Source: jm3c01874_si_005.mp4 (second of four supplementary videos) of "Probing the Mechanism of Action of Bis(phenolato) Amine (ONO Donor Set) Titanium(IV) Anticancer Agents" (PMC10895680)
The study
The authors make a series of titanium(IV) complexes and test how they affect human cancer cell lines in culture, mainly HCT-116 (colorectal carcinoma) and MCF-7 (breast carcinoma). One complex, 3c, is used in the filmed experiments.

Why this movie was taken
There are four videos, showing each of the two cell lines with and without 3c. By file order this is HCT-116 without 3c, the untreated control. The frames carry no cell-line or treatment label, so this assignment rests on the listed order. It is a single greyscale panel of one field of view. No fluorescent marker is mentioned or visible, and the imaging mode is not stated in the main text. The printed clock runs from 0 d 0 h to 5 d 0 h, about 2 h per frame if evenly spaced. Scale bar 500 µm; the field is 1.75 x 1.29 mm.

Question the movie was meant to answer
How do the number, shape and coverage of the cells change over five days when no compound is added?

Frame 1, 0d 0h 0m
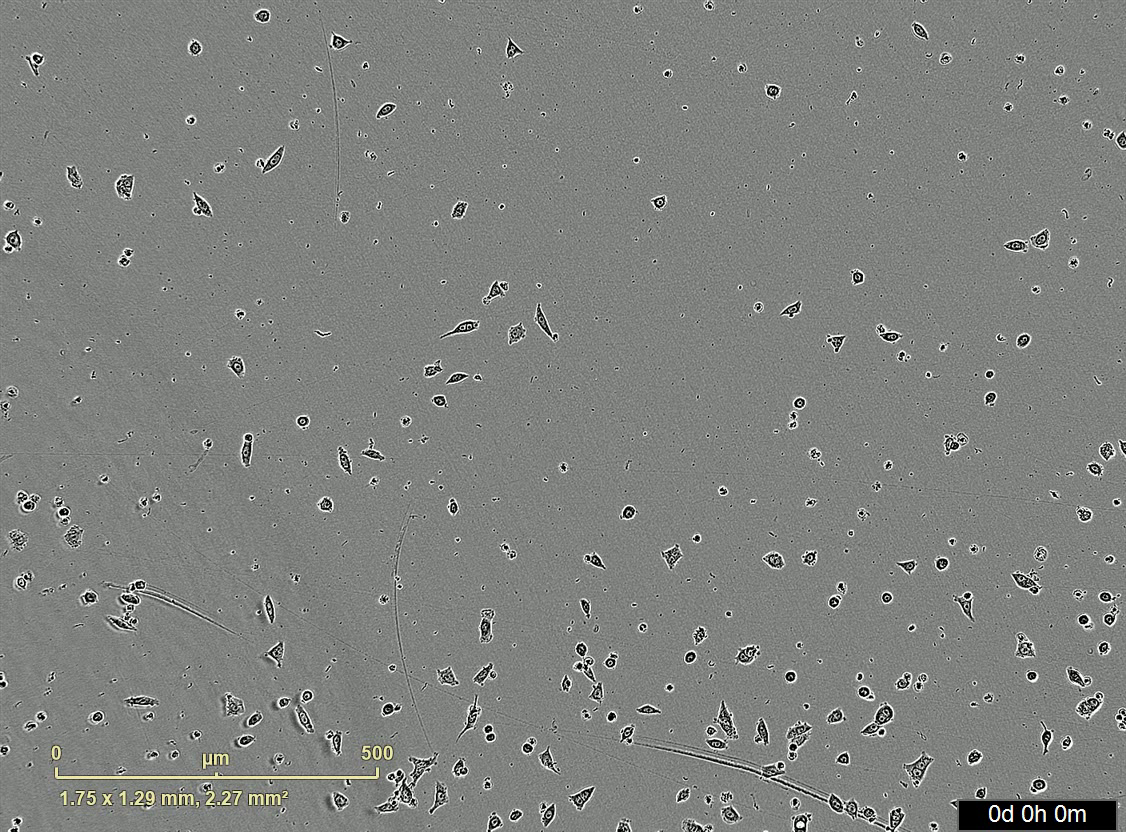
These are untreated epithelial carcinoma cells growing on culture plastic. The listed order would make them HCT-116, but nothing in the frames identifies the line, and the identical footage is also deposited as the fourth video, so it could equally be the MCF-7 control. In other work, such cells grip the substrate through integrins, spread by pushing out actin-rich edges, and divide roughly once a day; in HCT-116, mutant KRAS helps drive this. Daughters tend to stay joined through E-cadherin, so colonies widen and merge into a sheet. The movie shows how far that programme runs in five days without compound. Without a label, contrast comes from cell thickness and edges, so it reports shape and coverage but not death or cell cycle directly.

The population is now sparse, covering about 7% of the substrate, and still settling. Many cells are compact and round, with a bright rim, so they are probably weakly attached, although a few could be in mitosis. Others have flattened into spindles, triangles or polygons with short protrusions, showing that adhesion is under way. Most stand alone or in groups of two to four, and they are denser toward the lower edge, probably from uneven seeding. Small, knobbly bodies among them may be blebbing or dying cells, or fragments left from detachment and plating. Nearly all the substrate is free, so space should not yet limit growth.

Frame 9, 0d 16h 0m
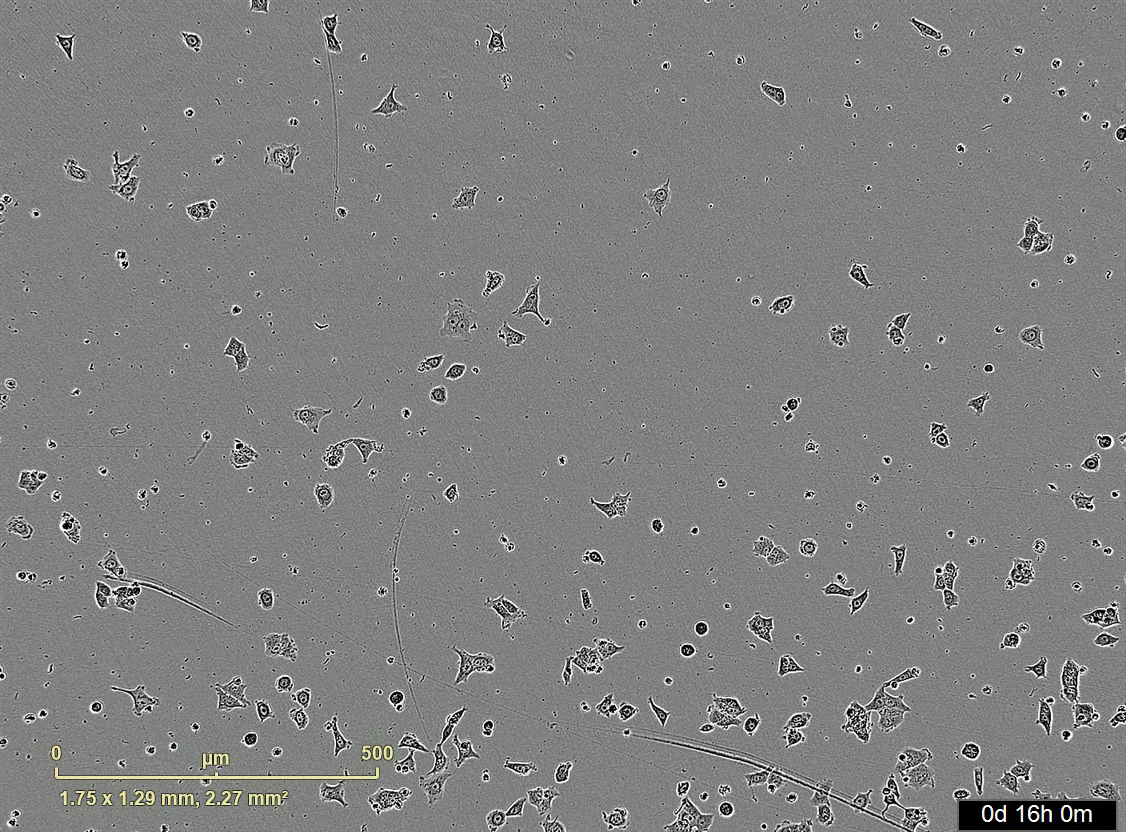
The cells have moved from settling to growing: they have spread, begun dividing and started to form small colonies. Many compact cells became flat polygons with pointed protrusions, much of this within the first 6 to 8 h, consistent with integrin adhesions maturing while actin pushes the edge outward.

Division is visible directly. One isolated, spread cell right of centre rounded into a tight doublet at 10 h, and its two daughters had flattened side by side by 14 h and remain together now. A pair farther up on the right also produced a rounded doublet and is now a cluster of about three. Lasting contact between daughters fits E-cadherin adhesion, though cells drifting together probably enlarge some groups too.

Many of the tiny, knobbly bodies neither spread nor moved, which strengthens the view that they are dead cells or fragments. Most substrate remains free, so crowding is unlikely to restrain growth yet.

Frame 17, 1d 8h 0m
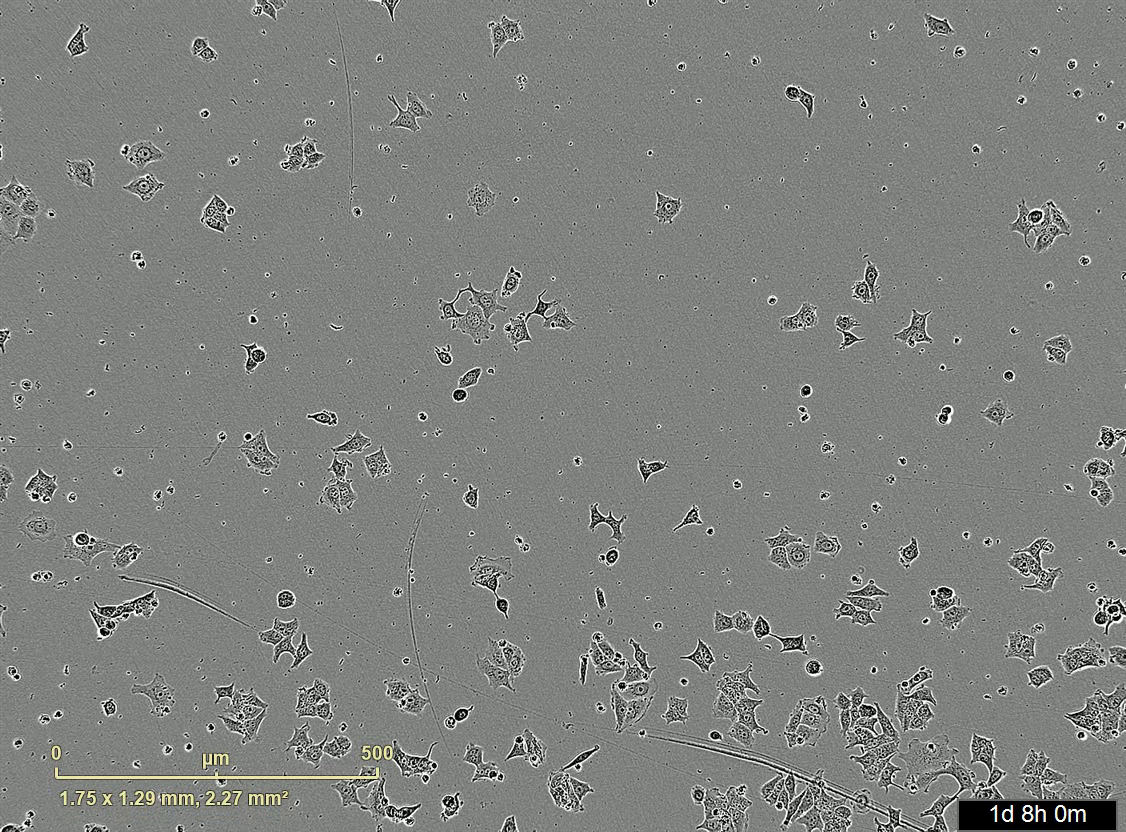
Proliferation is now the main driver of the population: singles and pairs have become colonies, many with four or more cells, most crowded toward the lower edge where the initial density was highest. Two separate spindle cells at lower right show how contact and division combine. They crawled together by 22 h, one rounded at 1 d 0 h, and the group then became a flat cluster of about four.

Nearby, a cell still flat at 1 d 6 h is now a tight, rounded doublet. That speed fits mitosis, in which cells loosen their adhesions and stiffen their actin cortex before the daughters respread. A newly rounded cell within the upper-right cluster is probably dividing too. By contrast, a small round body above the lower-right colonies has not flattened at any time since the start, and has been dark and compact since about 20 h. That is far too long for ordinary mitosis; it is probably dying or poorly attached.

Such losses seem outweighed by division, and colony edges still have ample free substrate for spreading.

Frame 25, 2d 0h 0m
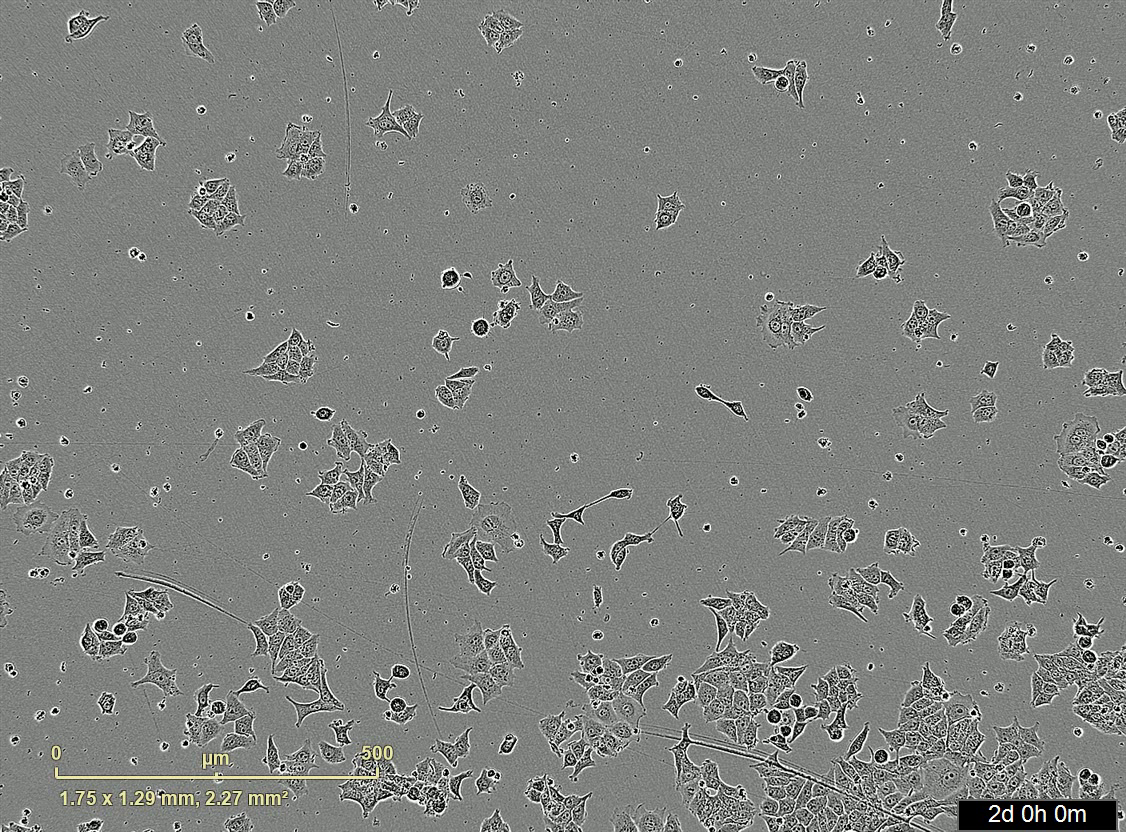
The population is now building epithelial sheets: repeated divisions enlarge the colonies, and neighbours near the lower edge have fused into broad patches of closely fitted polygonal cells. Cell-cell adhesion, probably through E-cadherin, would hold these joins.

The doublet at 1 d 8 h respread into a flat pair by 1 d 12 h and is now a cluster of about three, supporting mitosis. The flat cell to its right stayed spread until 1 d 16 h, rounded by 1 d 18 h and was a flat pair by 1 d 20 h, so adhesion returns within about 2 h. A lone upper-centre cell did the same over those hours. In the upper-right cluster, several neighbours rounded together at 1 d 18 h and were flat again by 1 d 20 h; it now holds about a dozen cells. Rounded cells inside the lower sheet suggest division continues despite contact, though some may be dying. The persistent round body noted earlier still has not spread.

Near the centre, new sisters crawl apart while still tethered. One cell rounded at 1 d 20 h, was a pair by 22 h, and its daughters are now spindles joined only by a thin strand. A doublet nearby drew out over about 100 µm within 2 h. Cohesion between sisters therefore varies. Much of the upper field remains free.

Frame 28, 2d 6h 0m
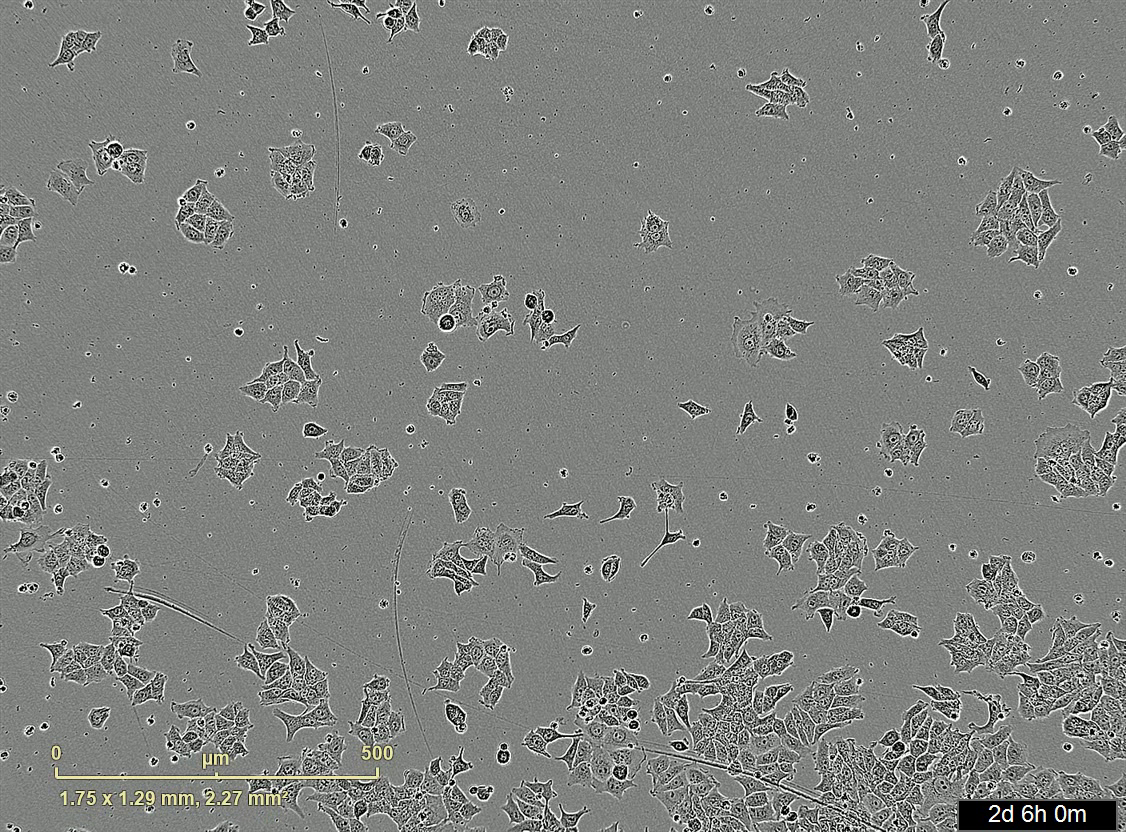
The population is advancing by short pulses of mitosis followed by quick respreading, and the larger colonies are starting to join. In a compact colony of roughly four cells above the lower-right sheet, most members rounded together by 2 d 2 h, and the group was a flat, slightly larger cluster by 2 d 6 h. A central colony did the same, with several round cells at 2 h and flat polygons by 6 h. Such near-synchrony probably reflects shared ancestry, since in other cell types sisters and even cousins have similar cycle lengths (PMC7018508).

Contacts also remodel. The colony row near the lower right split: its left cells separated while the rest joined the cluster below. The strand between the two upper spindle cells parted by 4 h. They are sisters from one division about 6 h earlier, so the strand was probably a stretched remnant of their contact or their cytokinetic bridge, and crawling finished the separation.

Not every round cell divides promptly. One near the central cluster was a large flat cell at 1 d 22 h and has stayed round since 2 d 0 h, unlike its respreading neighbours, so it may be delayed in mitosis, poorly attached or dying.

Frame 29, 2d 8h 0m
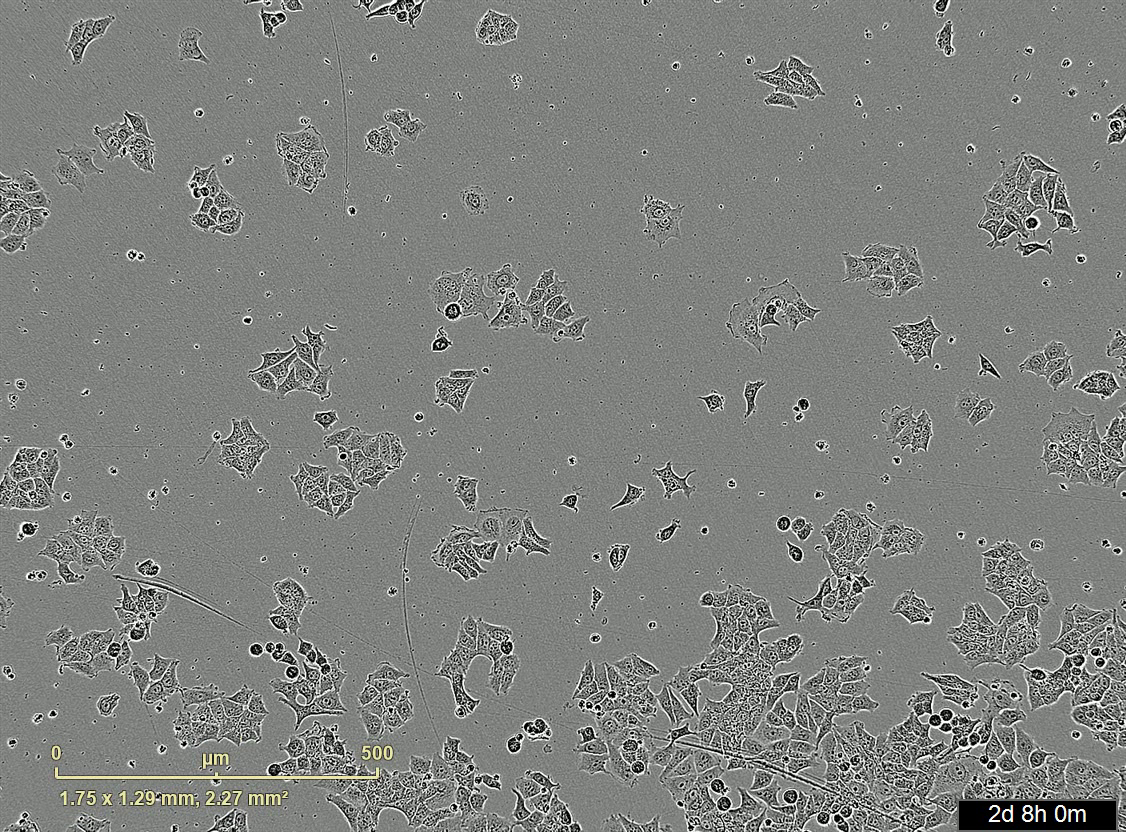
A new wave of mitotic rounding is passing through the lower colonies while cells that rounded earlier settle back into flat epithelium. Left of the dividing column at lower right, a flat patch of about four cells has come apart into round and teardrop-shaped cells within 2 h. Groups of round cells also appeared inside the lower-right sheet and in a lower-left colony. Relatives rounding together again fits shared cell-cycle timing, although stress or detachment could look similar until they respread. In contrast, the central colony that held two round cells is now a wider patch of flat polygons, so its probable divisions ended with readhesion. The round cell in the cluster beside it is still round after 8 h, making ordinary mitosis less likely.

Contacts are shifting both ways: the column now touches the small colony on its right, while the colony farther right has separated from the sheet beside it. The thin tether between two central cells has also broken, and the lower cell has shortened, probably by actomyosin contraction.

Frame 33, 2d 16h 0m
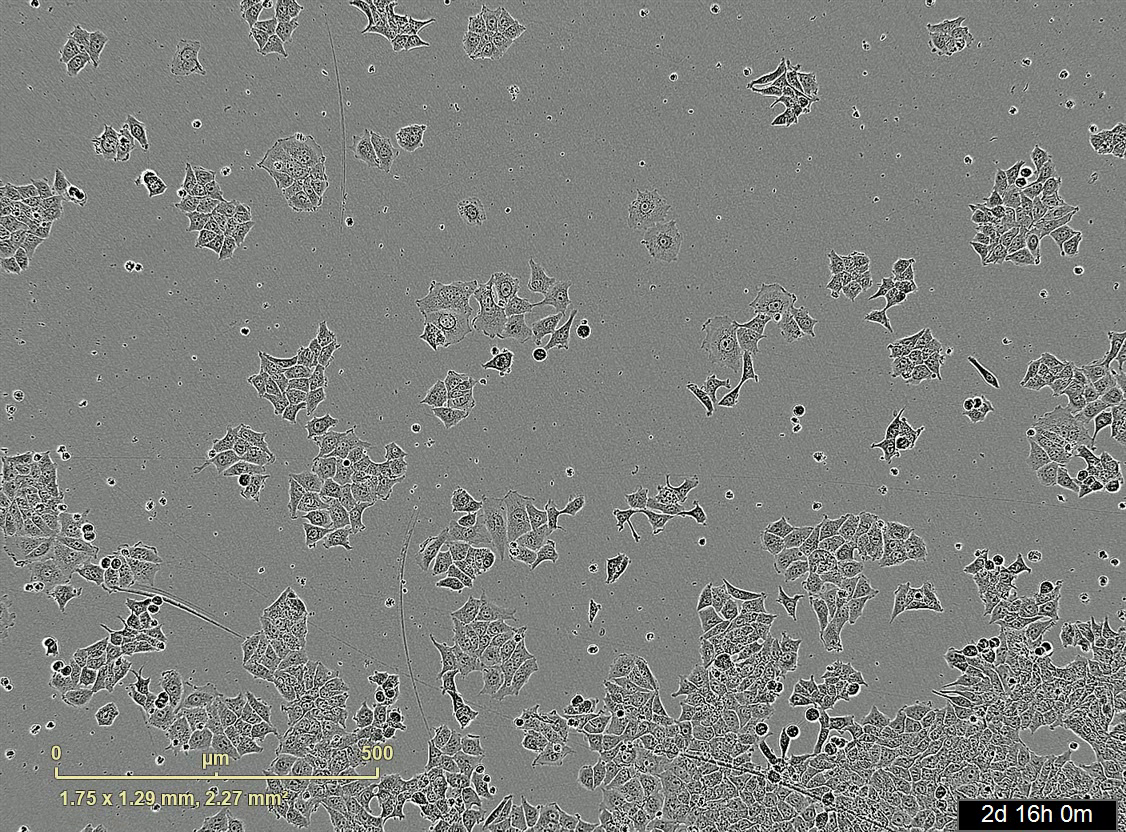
The population is entering the confluent phase in its densest region: division supplies cells, and spreading colonies fuse into one nearly continuous lower-right sheet with small open gaps. The round and teardrop-shaped cells left of the dividing column had respread by 2 d 10 h into a larger flat cluster, then joined the column by 14 h, supporting mitosis over stress.

Near the centre, the two spindle sisters once linked by a strand rounded together at 10 h, formed doublets by 12 h and became about four elongated cells, now touching the colony above. Their mother had rounded at 1 d 20 h, so both completed a cycle in about 14 h and in step, which ties synchrony to ancestry in this pair.

Division can also loosen contacts. A compact colony above rounded at 14 h and respread as two groups; inside the sheet, a patch flat at 12 h has opened around round and retracting cells. Rounding cells give up most of their footprint, and their junctions may weaken too, though these frames cannot show that.

The long-lived round cell in the central cluster flattened where it stood by 10 h and is now one large cell with a single large nucleus. Having stayed round for 8 h or more, it most likely left a stalled mitosis without dividing.

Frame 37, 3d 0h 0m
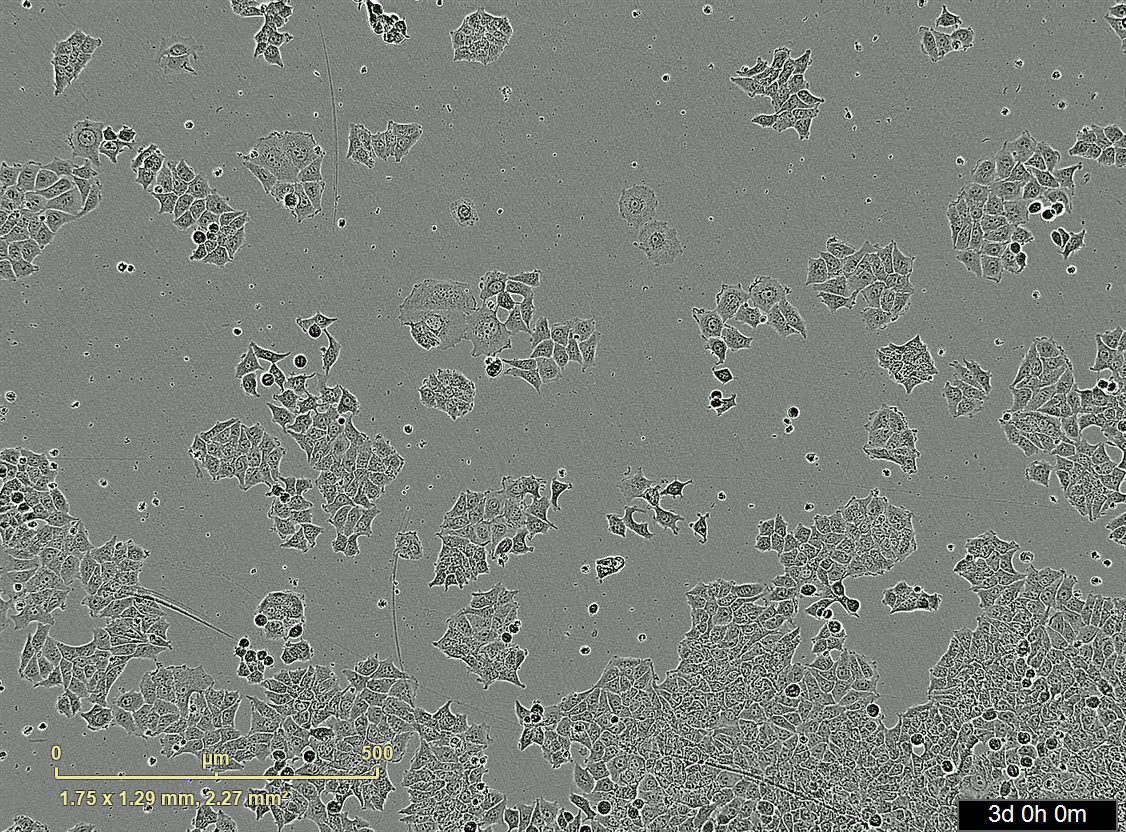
Division and spreading are now closing the remaining space in the dense lower-right region. The gap in the sheet near its right side shrank by 2 d 18 h and closed by 20 h. The round and retracting cells farther left were replaced by a flat sheet over the same hours, so that loosening was probably mitotic rather than damage.

Smaller colonies repeat the cycle: one farther up rounded at 18–20 h and was flat, with more cells, by 22 h. In the colony just above the sheet, the left arm rounded at 22 h and has respread as small cells, while its lower arm has now broken into round and dumbbell-shaped cells, some probably dividing. Motility adds recruits too: the lone spindle cell reached a small neighbouring colony by 20 h and flattened into it.

Growth is uneven. Two very large, flat cells near the upper centre are the sisters born at 1 d 18 h; neither has divided in the 30 h since, while the central spindle sisters took about 14 h. They keep growing and spreading, so they may be slow-cycling, polyploid or senescent, and sharing the trait suggests they inherited it from their mother.

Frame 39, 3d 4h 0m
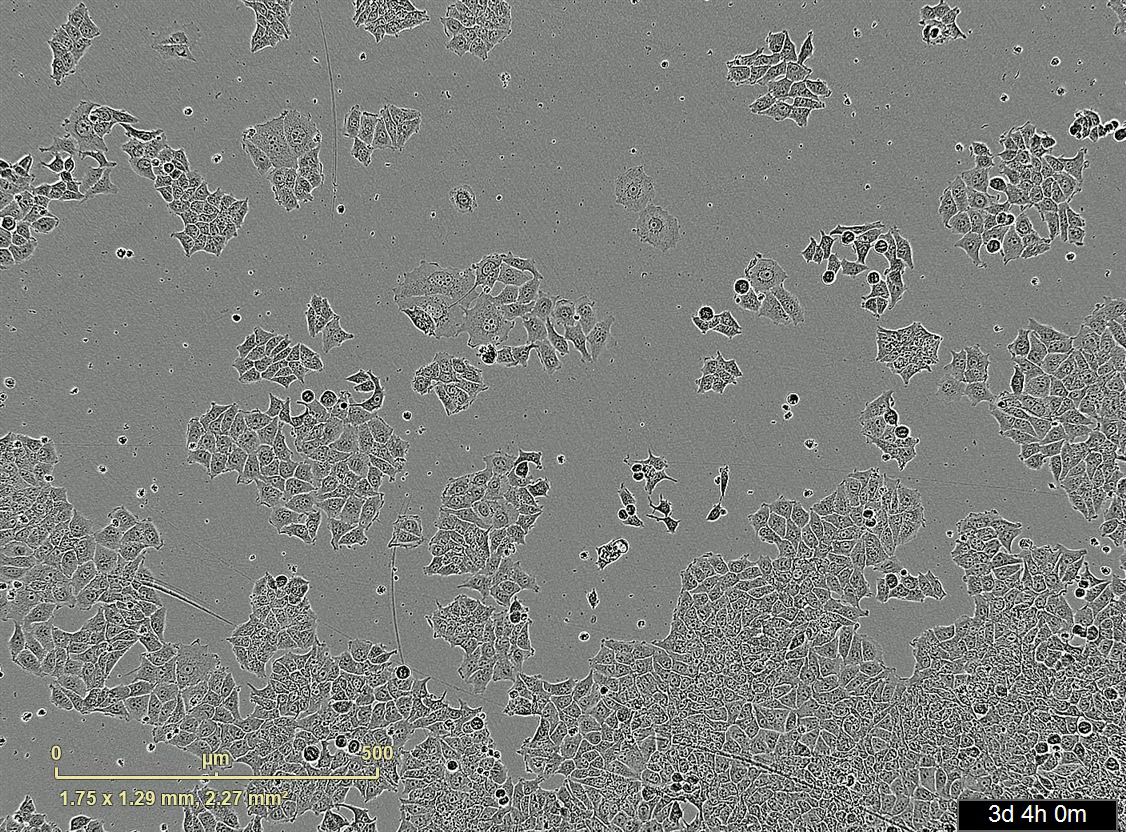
The dense region is consolidating into a single sheet while mitotic waves keep passing through the colonies outside it. The broken lower arm above the lower-right sheet had flattened by 2 h and is now joined to the sheet, which supports division over damage. Sheet cells also advanced into the neighbouring bay from its inner end, probably through lamellipodial spreading combined with pressure from added cells.

The loose spindle cells near the centre show how fast the cycle runs: several were round or doublets at 2 h and are now small, elongated pairs. One doublet has drawn out into two thin cells, so sisters begin crawling almost at once. The round doublets farther up have respread into a flat colony.

Another wave is starting at upper right, where a flat colony had one round cell at 2 h and has since opened into a ring of round and retracted cells. Their respreading will test whether this is mitosis. The two very large cells remain undivided.

